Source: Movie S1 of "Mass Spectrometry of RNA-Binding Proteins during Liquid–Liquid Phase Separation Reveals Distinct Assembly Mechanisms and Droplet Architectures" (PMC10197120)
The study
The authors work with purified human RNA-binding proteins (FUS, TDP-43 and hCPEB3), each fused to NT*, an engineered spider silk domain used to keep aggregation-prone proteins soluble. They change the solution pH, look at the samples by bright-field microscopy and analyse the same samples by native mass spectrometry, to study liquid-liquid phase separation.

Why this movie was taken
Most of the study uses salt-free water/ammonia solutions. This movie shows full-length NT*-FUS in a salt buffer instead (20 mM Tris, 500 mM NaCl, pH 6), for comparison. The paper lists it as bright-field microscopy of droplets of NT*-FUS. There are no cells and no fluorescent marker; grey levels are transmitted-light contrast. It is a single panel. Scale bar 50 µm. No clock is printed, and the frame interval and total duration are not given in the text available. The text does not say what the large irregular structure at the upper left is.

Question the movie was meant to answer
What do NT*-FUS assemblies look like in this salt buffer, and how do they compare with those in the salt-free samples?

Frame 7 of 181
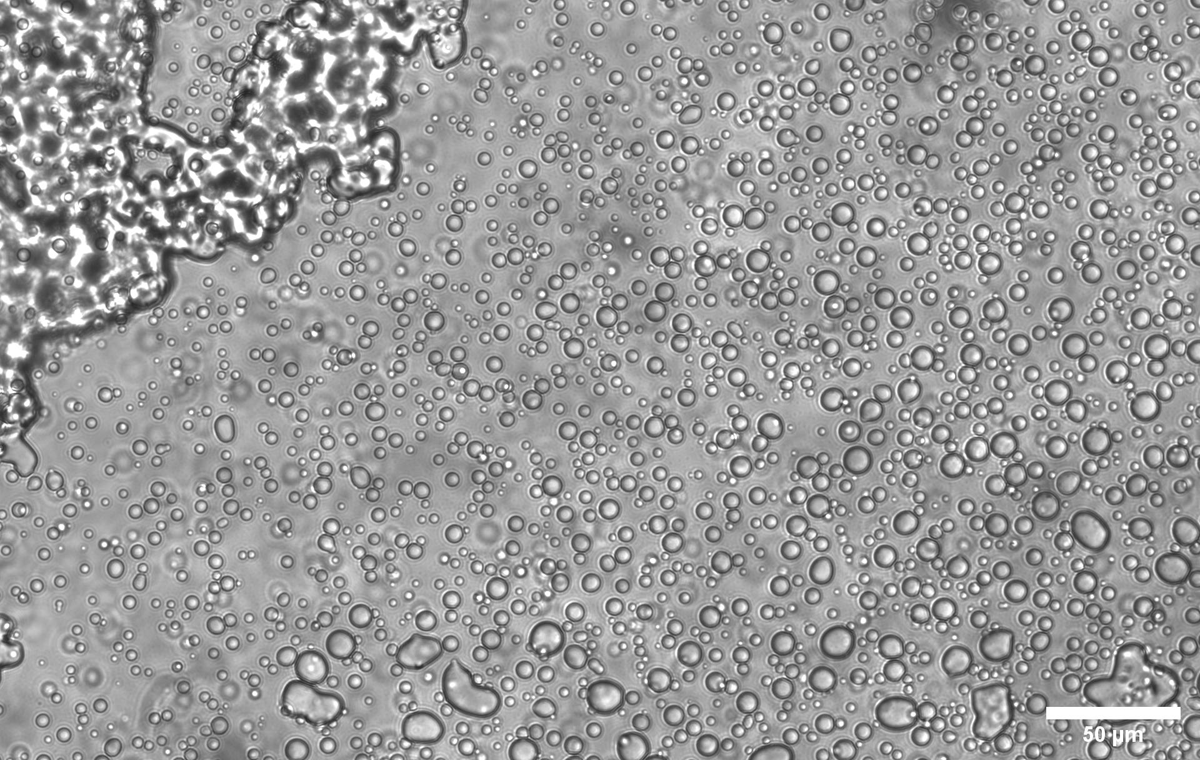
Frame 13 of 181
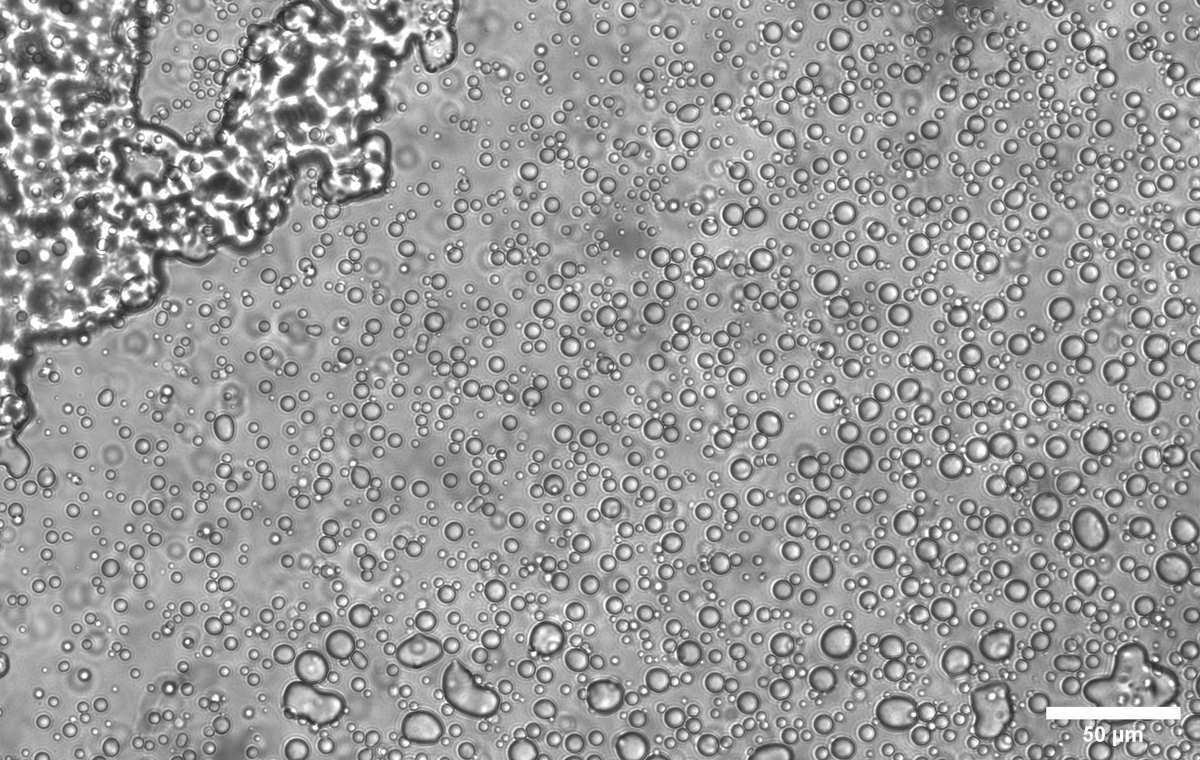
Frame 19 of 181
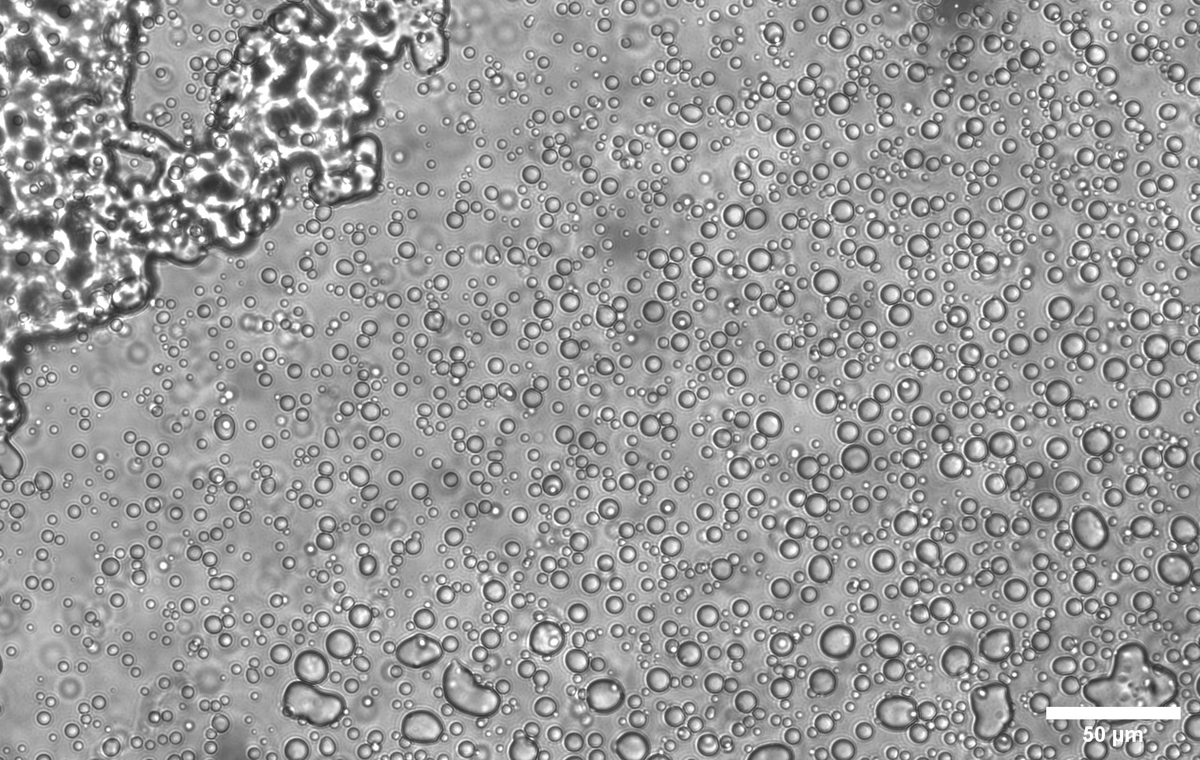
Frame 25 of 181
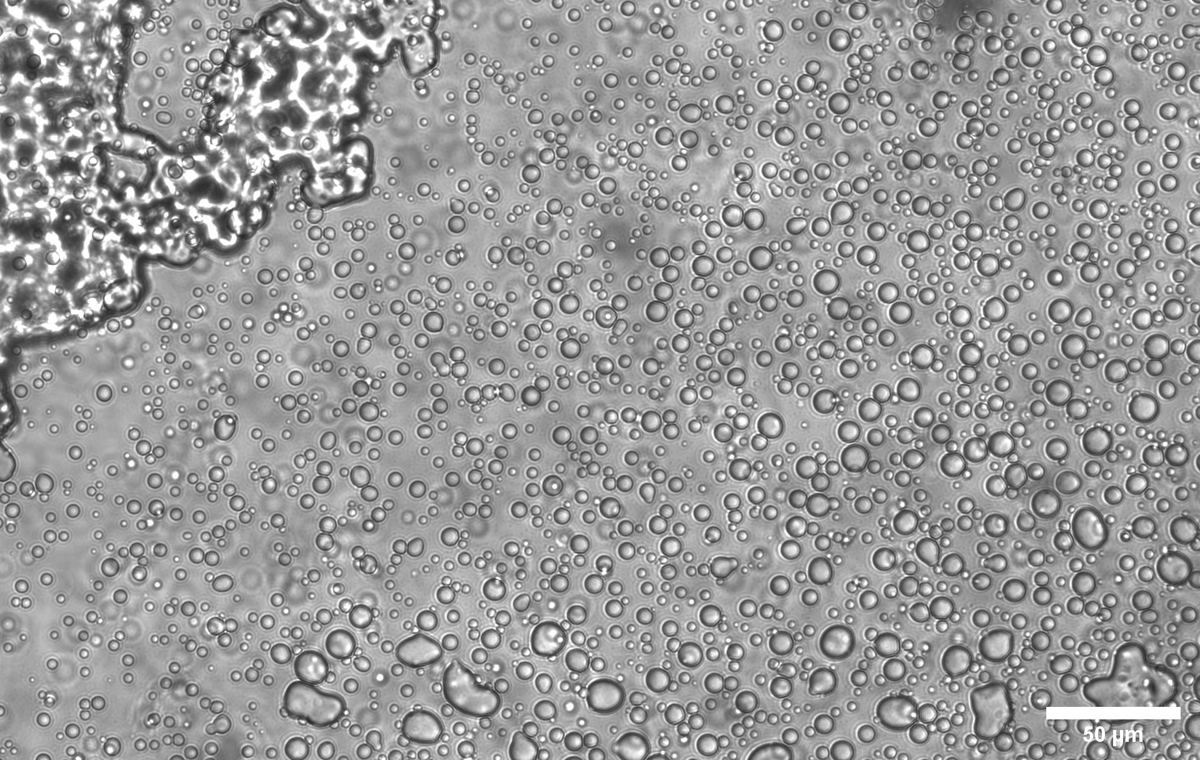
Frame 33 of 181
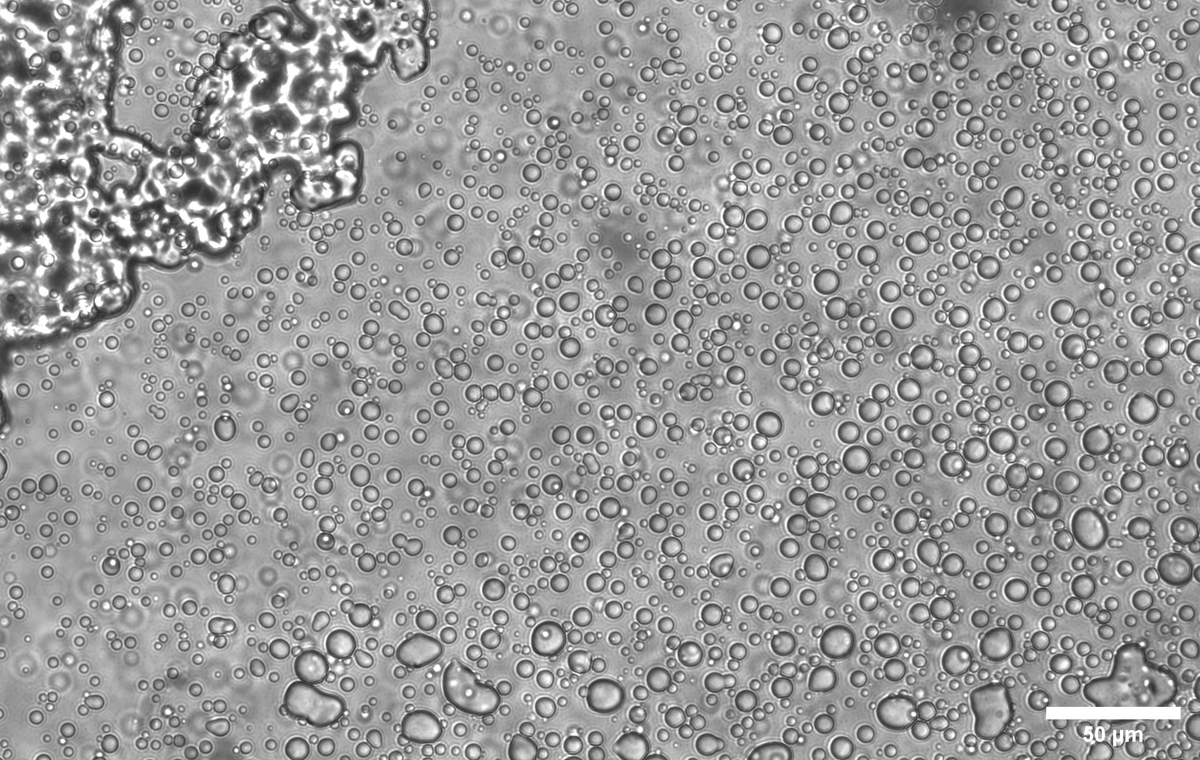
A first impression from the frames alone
Rounding after fusion slows about twofold during the recording. Similar merged pairs lose elongation about half as fast per frame late as early (the pair beside the lobed body in frames 7-25 against the mid-sized pair in 153-168), and elongated bodies accumulate. Neck filling still takes only a few frames. Ageing of FUS condensates is established in other work, and a rise in viscosity relative to surface tension would fit. Growing contact with glass or crowding would also slow rounding. The background does not mention change with time in this buffer.

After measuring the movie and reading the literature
Merged FUS droplets increasingly stay elongated within minutes
In one 15-minute recording of spider-silk-tagged FUS droplets in salt buffer, droplets that merged late rounded about three times more slowly than similar-sized early mergers (slower in 19 of 22 matched cases), and most were still elongated two minutes later.

When two liquid droplets join, surface tension pulls the pair into one round drop. The first reader compared one early and one late pair and proposed a twofold slowing from rising viscosity. I measured every merger that could be followed, 78 in all.

The cause is untested. There is one movie, one sample and no rheology. What is seen is clear. Rounding took longer than 50 s in 6 of 30 mergers in the first 45 frames and in 19 of 23 from frame 90. Two minutes after joining, 4 of 25 early bodies were still elongated against 14 of 19 late ones. Droplets also grow, and larger ones round more slowly, so size must be matched: of 22 late mergers with an early partner of equal size, 19 were slower, by a median 2.8-fold. Regression gives about fivefold over the movie, with a wide interval of 2 to 11. The supplement supplies the clock, 5 s per frame.

The kind of change differs from the reader's proposal. A decay to a circle fits poorly; a decay that stops short fits well. The leftover elongation rises from 0.08 to 0.36 and survives size correction, whereas the fast part's twofold slowing does not. An isolated pair that joined at frame 145 is still pear-shaped 30 frames later. Rising viscosity alone would delay rounding, not stall it.

Two causes remain. Ageing of the dense phase (about 55%) is favoured because sample time predicts rounding while time spent on the bottom does not, because the trend survives correction for how freely each body rotates, because 9 of 12 late bodies that turned freely were still slow, and because the plate was non-binding. Growing grip on the well bottom (about 35%) is favoured because bodies that turned little did worse, slow in 16 of 16, because larger droplets move less later, and because rounding time rises with the second to third power of diameter. Motion is below free diffusion throughout, so friction probably contributes in either case.

The paper uses the movie to show droplets that 'fuse on a minute timescale' and does not report this change in what I read. Its Fig. S1 shows NT*-FUS leaving the soluble fraction at pH 6 over a day or more in low-salt Tris, a different measurement. Aged condensates that fuse less and stay aspherical are known; FUS maturation over days is known. This is a new case of a known kind, notable mainly for speed. Fusing suspended droplets at set ages would decide.

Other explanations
1. Growing wetting or adhesion to the bottom as main cause (about 35%). For: the rotation correlations and size scaling above; rotation per 50 s falls 9.4 to 5.6° and is well below free diffusion (about 33° at 7.5 µm) from the start; 50 s displacement of isolated droplets falls 0.51 to 0.32 µm (7-9 µm) and 0.67 to 0.54 µm (5.5-7 µm). Against: 4-5.5 µm droplets nearly flat (0.81 to 0.79); residence no effect after correction; clock term survives rotation; unpinned bodies also slow. Friction with the bottom very likely contributes throughout. Shown for neither: a direct contact measurement.
2. Crowding (<5%): no regression effect; isolated pairs stall.
3. Larger droplets later (real, but not sufficient): uncorrected slowing is 9-fold, corrected 2-11; size-matched ratio 2.8.
4. Feeding by small droplets (<5%): area changes limited to <25%; isolated examples stall.
5. Focus, segmentation or timing (<5%): visible in raw frames; timing cannot cause incomplete rounding.
6. Slow salt or pH mixing after dilution (about 5%): not testable.

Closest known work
Nearest opened: PMC10226127. It states that matured condensates usually show reduced fusion propensity, and that aged condensates, FUS included, are aspherical, citing Jawerth 2020; irregular shapes from nonergodic coalescence are also cited (Garaizar 2022, PMC8924231, not opened). Same phenomenon; simulations, not NT*-FUS, no size-corrected time course.
PMC8514506 (opened): fusion governed by viscoelastic relaxation; cites PGL-3 relaxation rising from <10 ms to 11 min over 45 h. Different protein, slower clock.
PMC11288893 (opened): FUS droplets mature from the surface over days to months. Same protein, much slower.
PMC4660210 (opened): FUS droplets fuse over 20-40 s, like our early mergers.
PMC11919717 (opened): age-dependent viscosity in other condensates.
PMC8844811 (abstract only; not available): FUS LC condensates formed cold show arrested coalescence.
Patel 2015 and Jawerth 2020, the main FUS ageing papers, could not be read, so faster FUS ageing may already be published.
Left as new: a size-corrected count of increasingly incomplete rounding for NT*-FUS in 0.5 M NaCl, within 15 min, in one sample.

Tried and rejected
Simple dark-ring threshold broke up interiors; replaced. First event filter kept 24 mergers, one late; relaxed. Uncorrected 9-fold slowing rejected as inflated by size. Twofold slowing of the fast part: not significant after size correction. Local-rate windows: at fixed time since merger the clock effect was weak beyond 90 s, but those windows hold only still-elongated bodies, so they are biased and not used. 'Both parents <25 frames on the bottom' (1.54±0.46) is not a clean control because early residence is truncated. Some automatic events are not clean pairs (frame 146 at x875 y434; frame 59 at x405 y548 had an elongated parent).

